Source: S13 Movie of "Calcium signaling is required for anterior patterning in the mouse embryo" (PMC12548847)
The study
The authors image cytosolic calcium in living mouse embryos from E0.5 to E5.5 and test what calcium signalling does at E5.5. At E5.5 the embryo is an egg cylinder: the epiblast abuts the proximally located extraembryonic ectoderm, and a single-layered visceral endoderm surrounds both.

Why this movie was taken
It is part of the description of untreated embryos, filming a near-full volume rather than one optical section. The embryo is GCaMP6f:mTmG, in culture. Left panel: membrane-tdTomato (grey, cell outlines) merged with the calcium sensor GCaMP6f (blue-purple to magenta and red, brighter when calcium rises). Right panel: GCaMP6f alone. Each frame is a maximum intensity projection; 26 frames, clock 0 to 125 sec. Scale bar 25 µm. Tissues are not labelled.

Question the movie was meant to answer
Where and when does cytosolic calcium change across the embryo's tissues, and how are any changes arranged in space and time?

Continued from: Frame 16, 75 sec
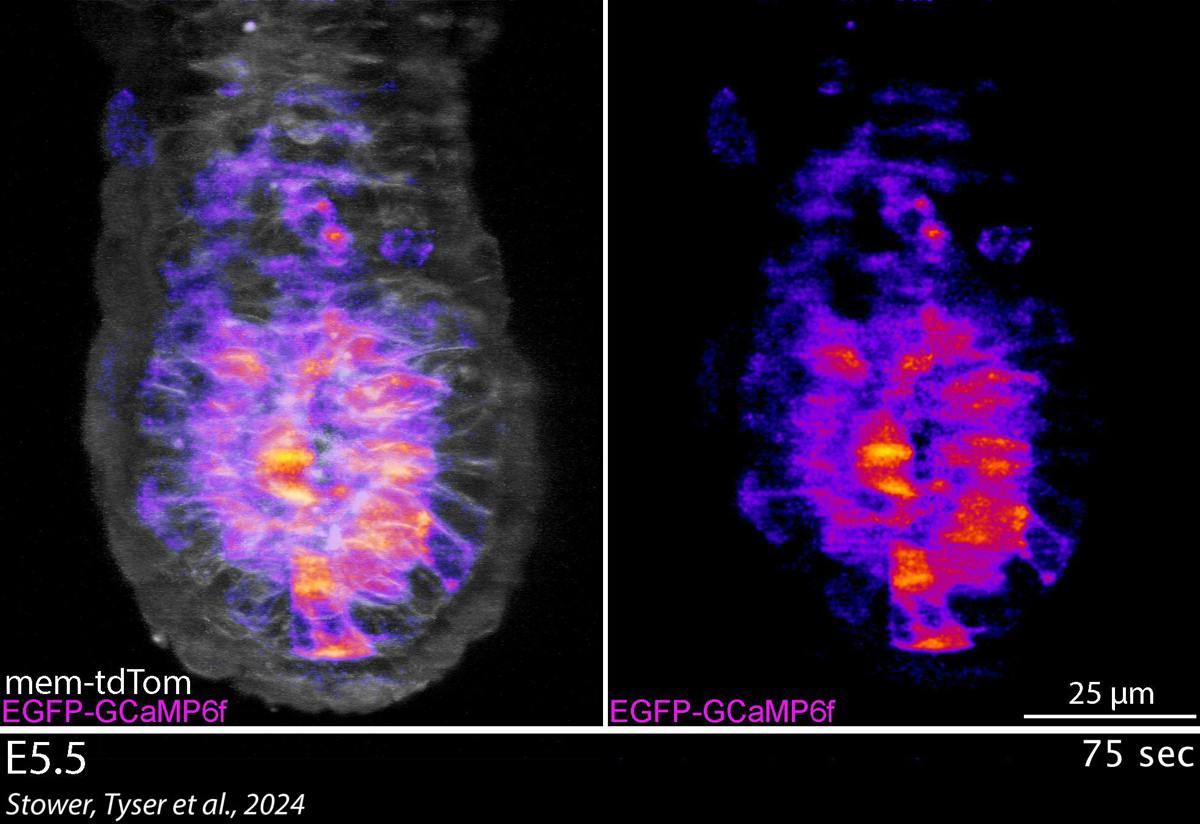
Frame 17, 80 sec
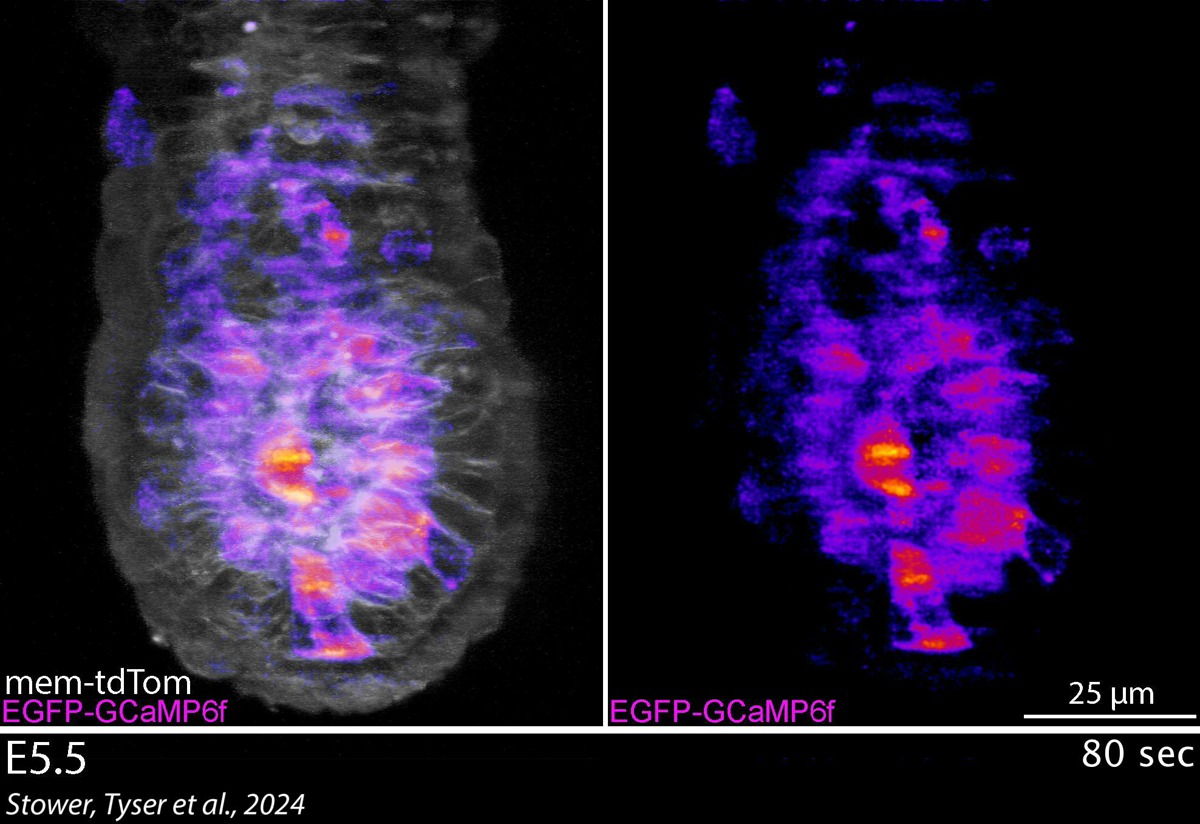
Clearance continues across the epiblast, and GCaMP6f signal drops by about a quarter in 5 s. Cells that fired strongly are now recovering too: the cells on the far side of the central dark space from the persistent streaks lose most of their hotspots, and the distal block dims while keeping its straight edge. Basal regions that responded weakly are mostly dark, probably because their calcium was already close to rest, so this need not mean faster pumping there.

The pair of streaks fades least, by roughly an eighth. As neighbours darken, they and the signal between them appear to belong to one rounded body, about 8 by 10 µm, centred on the membrane-poor dark space. This body, or two adjoining cells, therefore probably occupies the space I first took for the cavity. No unlit nucleus shows within it. It began to fire about 10 s after the distal block, so a later start alone could leave it brighter now; continuing release, slow removal or more sensor remain possible.

One of the two small extraembryonic foci fades while the other persists, so they recover separately. The proximal endoderm patch becomes slightly denser without spreading, supporting a slow, local transient rather than a signal passed along the layer.

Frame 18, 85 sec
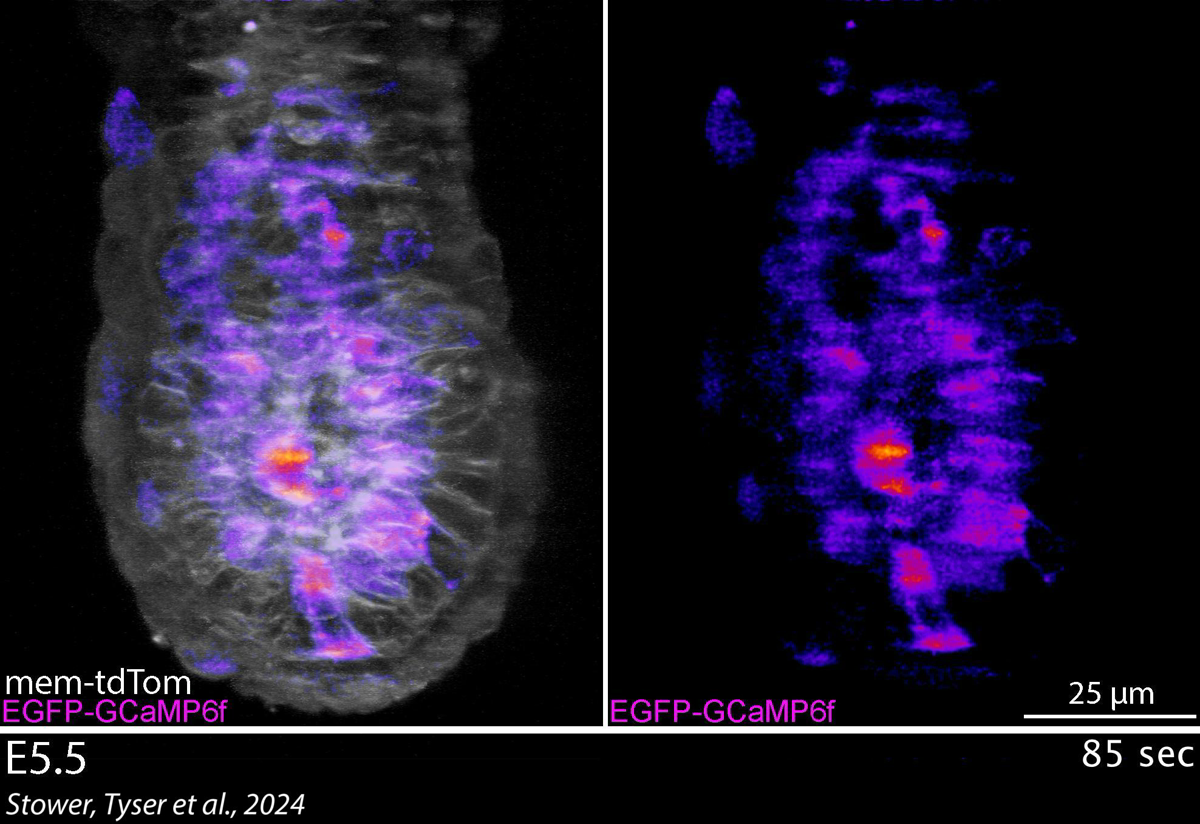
Visceral endoderm signals weakly at scattered places while the epiblast recovers. A small GCaMP6f patch, about 6 µm long, appears in the distal endoderm where there were only faint flecks at 80 s. Speckle also returns in the lateral endoderm; this site was already faintly lit between about 45 and 75 s, while the epiblast was high, and dipped at 80 s. With the steady proximal patch, that makes three sites along one side, separated by 25 µm or more of mostly dark tissue, which favours separate cells over a wave along the layer. Only the distal patch trails the epiblast surge by a full minute, so no common delay points to a cue from the epiblast. A further compact signal at the epiblast's lateral edge lies inside the epiblast outline and is fading from the surge; it is probably the last lit basal end of an epiblast cell.

Epiblast clearance now reaches its most persistent cells. The distal block and its basal edge dim clearly, and the streaks of the rounded central body start to fade, the distal one more, so their high calcium was prolonged rather than permanent. The bright extraembryonic focus stays high.

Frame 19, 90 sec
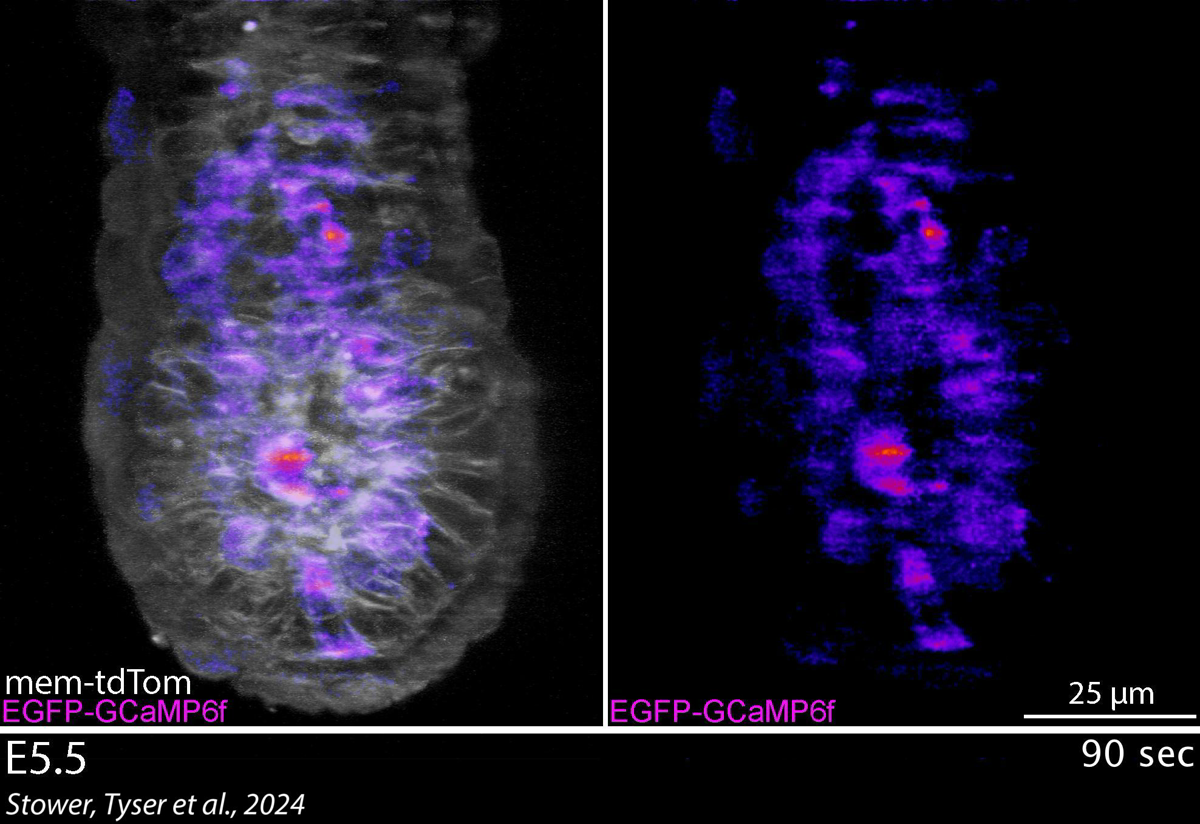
The visceral endoderm's weak signals thin while the epiblast keeps clearing. The proximal endoderm patch, dense at 85 s, drops to a fainter, narrower strip, and the distal patch weakens in the same 5 s. The two cells are about 80 µm apart, and both signals sit near the limit of detection, so a simultaneous drop could be the end of two transients or only a flicker in what can be seen; one frame cannot tell. The lateral speckle becomes more diffuse. No site spreads to its neighbour here.

In the epiblast, the distal block and its basal edge dim together, as expected if pumps clear calcium throughout one cell. The persistent body over the central dark space also loses GCaMP6f signal, its hottest streak shrinking, so even the slowest cells are recovering. The faint basal end at the epiblast's lateral edge fades with them.

The bright extraembryonic focus stays high, and a smaller one just proximal to it brightens again, possibly a repeat release. Signal around these foci is also wider than before the epiblast surge. They therefore do not follow the epiblast's recovery, which favours local control.

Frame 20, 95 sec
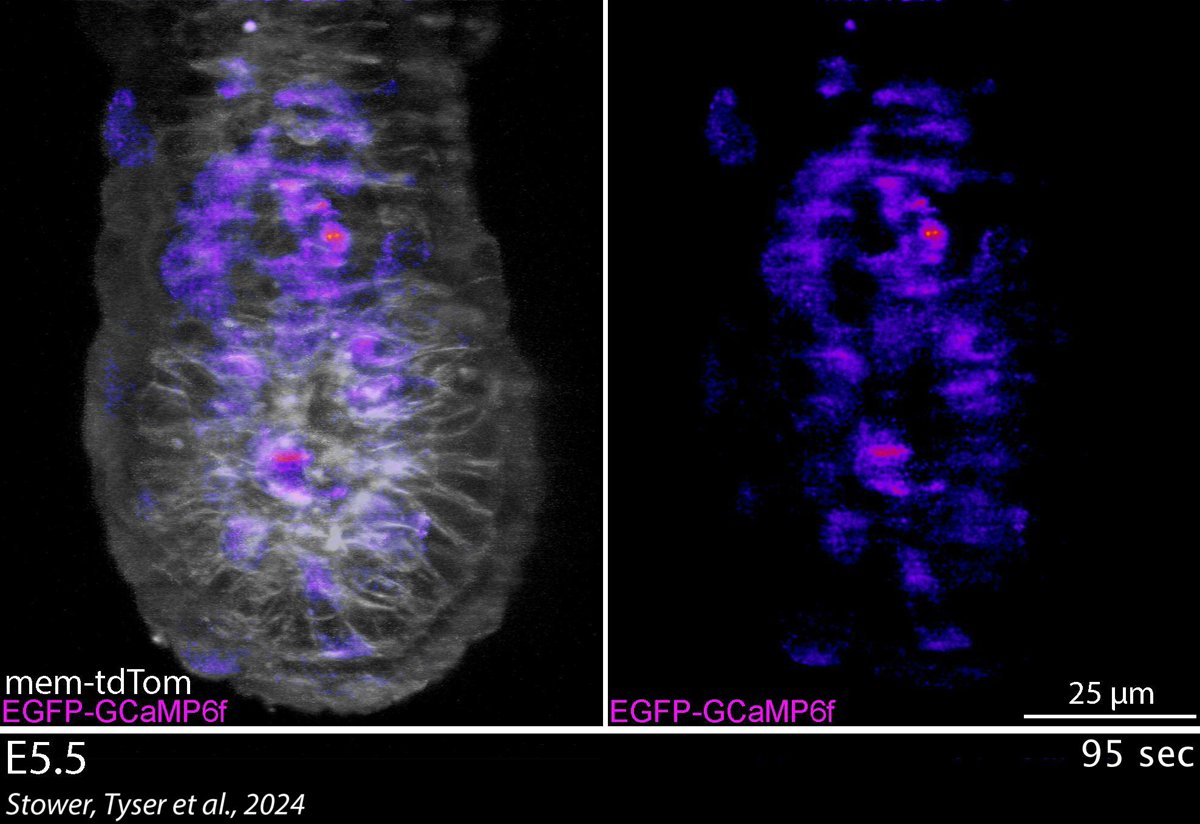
Calcium in two visceral endoderm cells reads high again. The proximal cell's GCaMP6f patch refills to about 7 by 11 µm, while the distal endoderm patch grows denser and longer. A renewed pulse of release could do this, but a one-frame dip in such weak signals, shared by two distant cells, is more likely a detection effect, in which case each cell has stayed raised throughout. The lateral endoderm between them fades further, which argues against a wave along the layer.

The epiblast keeps clearing calcium. The distal block and its basal edge dim together, and many radial cells approach darkness. The rounded body over the central dark space loses its hottest signal but remains the brightest epiblast site. It is falling about as steeply as the block did 10 s earlier, so its lead probably reflects a later start, not slower pumping.

The bright extraembryonic focus stays high, and signal around it is spreading: the lit extraembryonic area is now well over half as large again as at 45 s. The epiblast's decline is therefore a tissue-specific recovery rather than general bleaching.

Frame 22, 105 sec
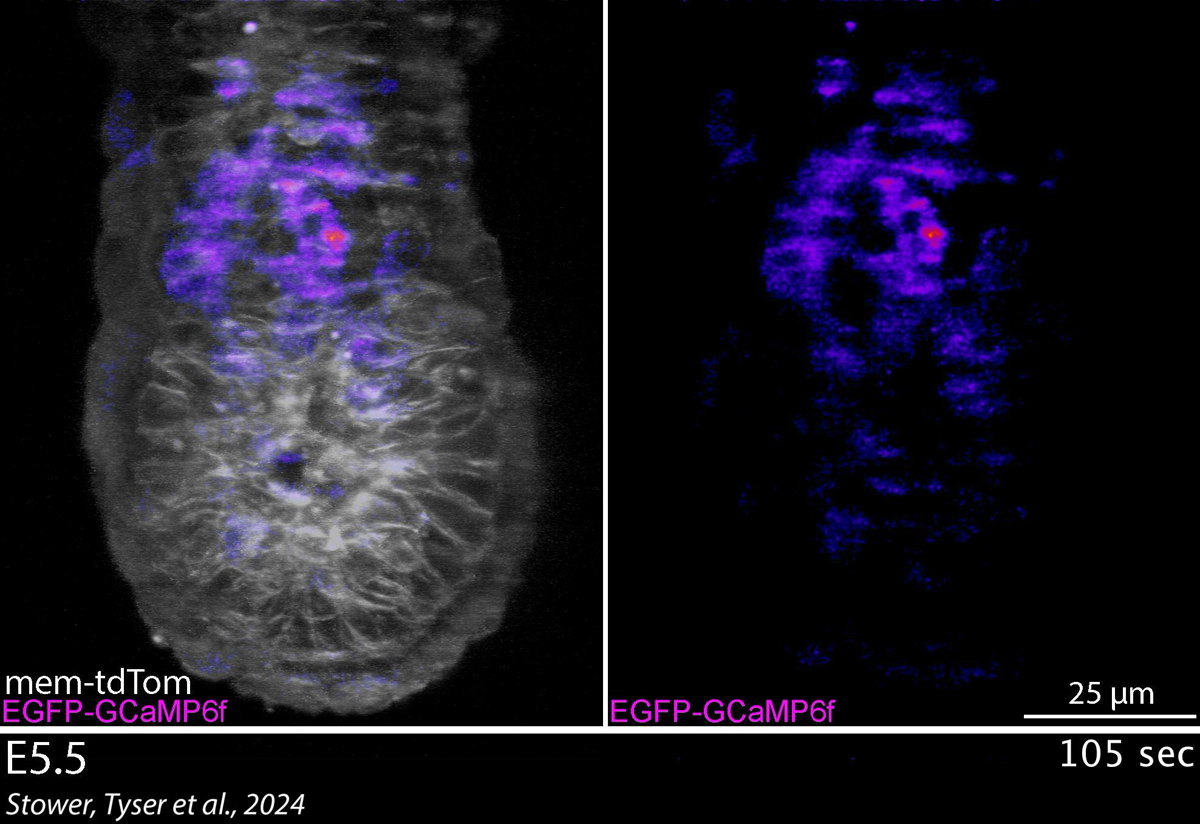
The epiblast has almost finished its calcium event: distal cells are close to their starting darkness about 80 s after the first foci lit, a fast rise followed by a longer recovery. The distal block is reduced to flecks and its basal edge is gone. The rounded body over the central dark space loses its hot streak by 100 s and keeps only faint signal by 105 s, and the membrane-poor space shows through dark again. Its fall has been steady, not abrupt: it stayed above half its maximum for about 46 s, against 48 s in the distal block, but began and ended about 10 s later. Its persistence therefore needs no special pump or release; it is mostly a delayed copy of the same transient.

Recovery is least complete in proximal epiblast cells near the extraembryonic border, perhaps through residual release, higher sensor level or overlapping tissue.

The proximal endoderm patch holds at 100 s, then thins at 105 s, about 30 s after it filled, as a small focus appears at its distal end; the distal endoderm patch nearly disappears. Extraembryonic patches and their bright focus remain high, so the tissues still recover independently.

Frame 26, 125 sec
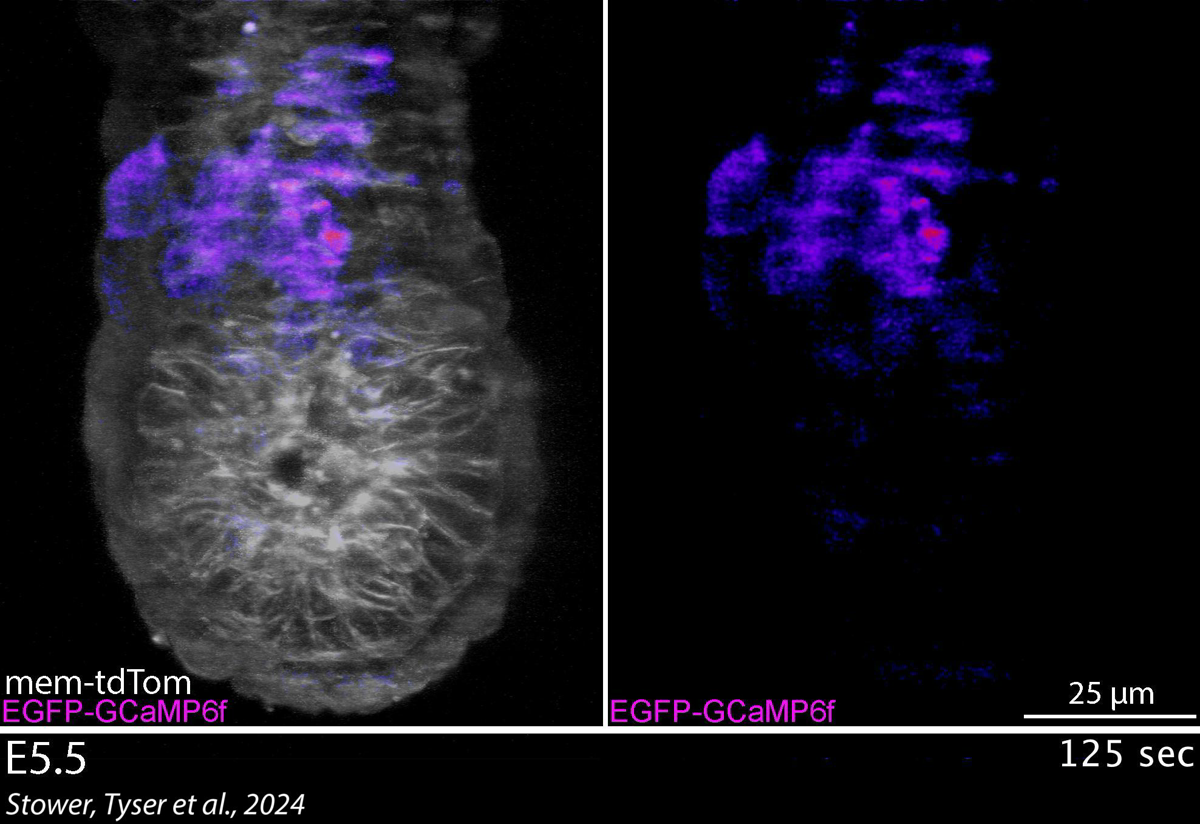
A visceral endoderm cell beside the extraembryonic ectoderm has fired the clearest outer-layer transient so far. GCaMP6f signal is faint at the cell's proximal end at 115 s, traces a crescent along the cell by 120 s, and fills a sharply bounded area about 9 by 14 µm by 125 s, which fits regenerative release spreading within one cell. The cell lies just distal to, and partly overlaps, the earlier proximal endoderm patch, where a focus at the shared border was lit at 105 s, and weak signal now rises distal to its straight border, probably in the next neighbour. That order makes a slow, short-range relay along the layer possible, though independent firing remains so.

Far proximally, a probable extraembryonic cell rises from about 105 to 125 s around a dark nucleus. It is about as far from the epiblast as the earlier lone transient but roughly 27 µm away across the embryo, so it is a different cell. It joins a general widening of extraembryonic signal.

The epiblast's last proximal cells keep clearing and do not refire, despite raised extraembryonic calcium nearby. Quiescence could reflect refractoriness, weak coupling, or simply no new trigger.

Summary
Calcium stays low in most cells because pumps clear it. Release, probably through IP3 receptors, raises it within seconds, and GCaMP6f reports the change. At 0 s the epiblast and visceral endoderm were nearly silent, while patches of probable extraembryonic ectoderm were already raised. One cell just proximal to the epiblast fired at 15–20 s and faded over about 100 s; a second brightened at 20 s and stayed high. Epiblast foci lit near the apical centre at 25 s. By 35 s calcium had spread toward the basal ends of several cells; recruitment was complete by about 55 s, when mean signal peaked. The strongest regions stayed above half their maximum for about 40–48 s, and by 105 s distal cells were almost dark, with no second surge by 125 s. A far proximal cell fired for about 20 s. Visceral endoderm signalled weakly and in scattered places, clearly from about 75 s, then one cell filled at 120–125 s. The lit extraembryonic area roughly doubled between 45 and 125 s.

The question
The movie answers this partly. It clearly shows that calcium changes differ by tissue: a multicellular epiblast event lasting about 80 s (25, 35, 75 and 105 s), scattered single-cell transients proximally (20 and 45 s), prolonged and widening extraembryonic signal (0, 90 and 125 s), and sparse endoderm activity (75 and 125 s). Epiblast recruitment began at several foci and was staggered, with no single smooth wavefront visible. No endoderm cell lit before it, unlike a companion movie of another embryo in which a wave enters the epiblast from an endoderm cell. Projection hides depth, so foci may have been linked and some proximal cells cannot be assigned to a tissue. One event in one embryo cannot show recurrence, and nothing here identifies the trigger or the route between cells. Times use the printed clock; if the caption's 20 s interval is right, durations are four times longer and speeds four times lower.

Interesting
First, some epiblast cells fire from their apical toward their basal ends (25–35 s). Release sites or receptors may be concentrated apically, or a ligand may act from a lumen. I am fairly sure of the direction, because a companion movie of another embryo, sampled every 2 s, shows the same order; there half-maximal signal lasted only about 10 s. IP3 receptor staining and apyrase to remove ATP would test the cause.

Second, extraembryonic signal widens from about 45 s, during the epiblast surge, and keeps widening as the epiblast quietens. This could be a delayed response or unrelated activity. I am fairly sure of the rise, but not of any link. Gap-junction blockers, separated tissues and longer recordings could distinguish these.

Third, a rounded body, about 8 by 10 µm, lights exactly over the dark space first taken for the cavity. It fires and recovers about 10 s after the distal block, for the same duration. It might be a mitotic cell, since epiblast nuclei at E6–6.5 divide near the apical surface [PMC3704669] and no unlit nucleus shows inside it. I am sure of the position and delay, but its identity is a guess: cells at another depth could look the same. A histone reporter, a lumen marker and the unprojected volume would test it.

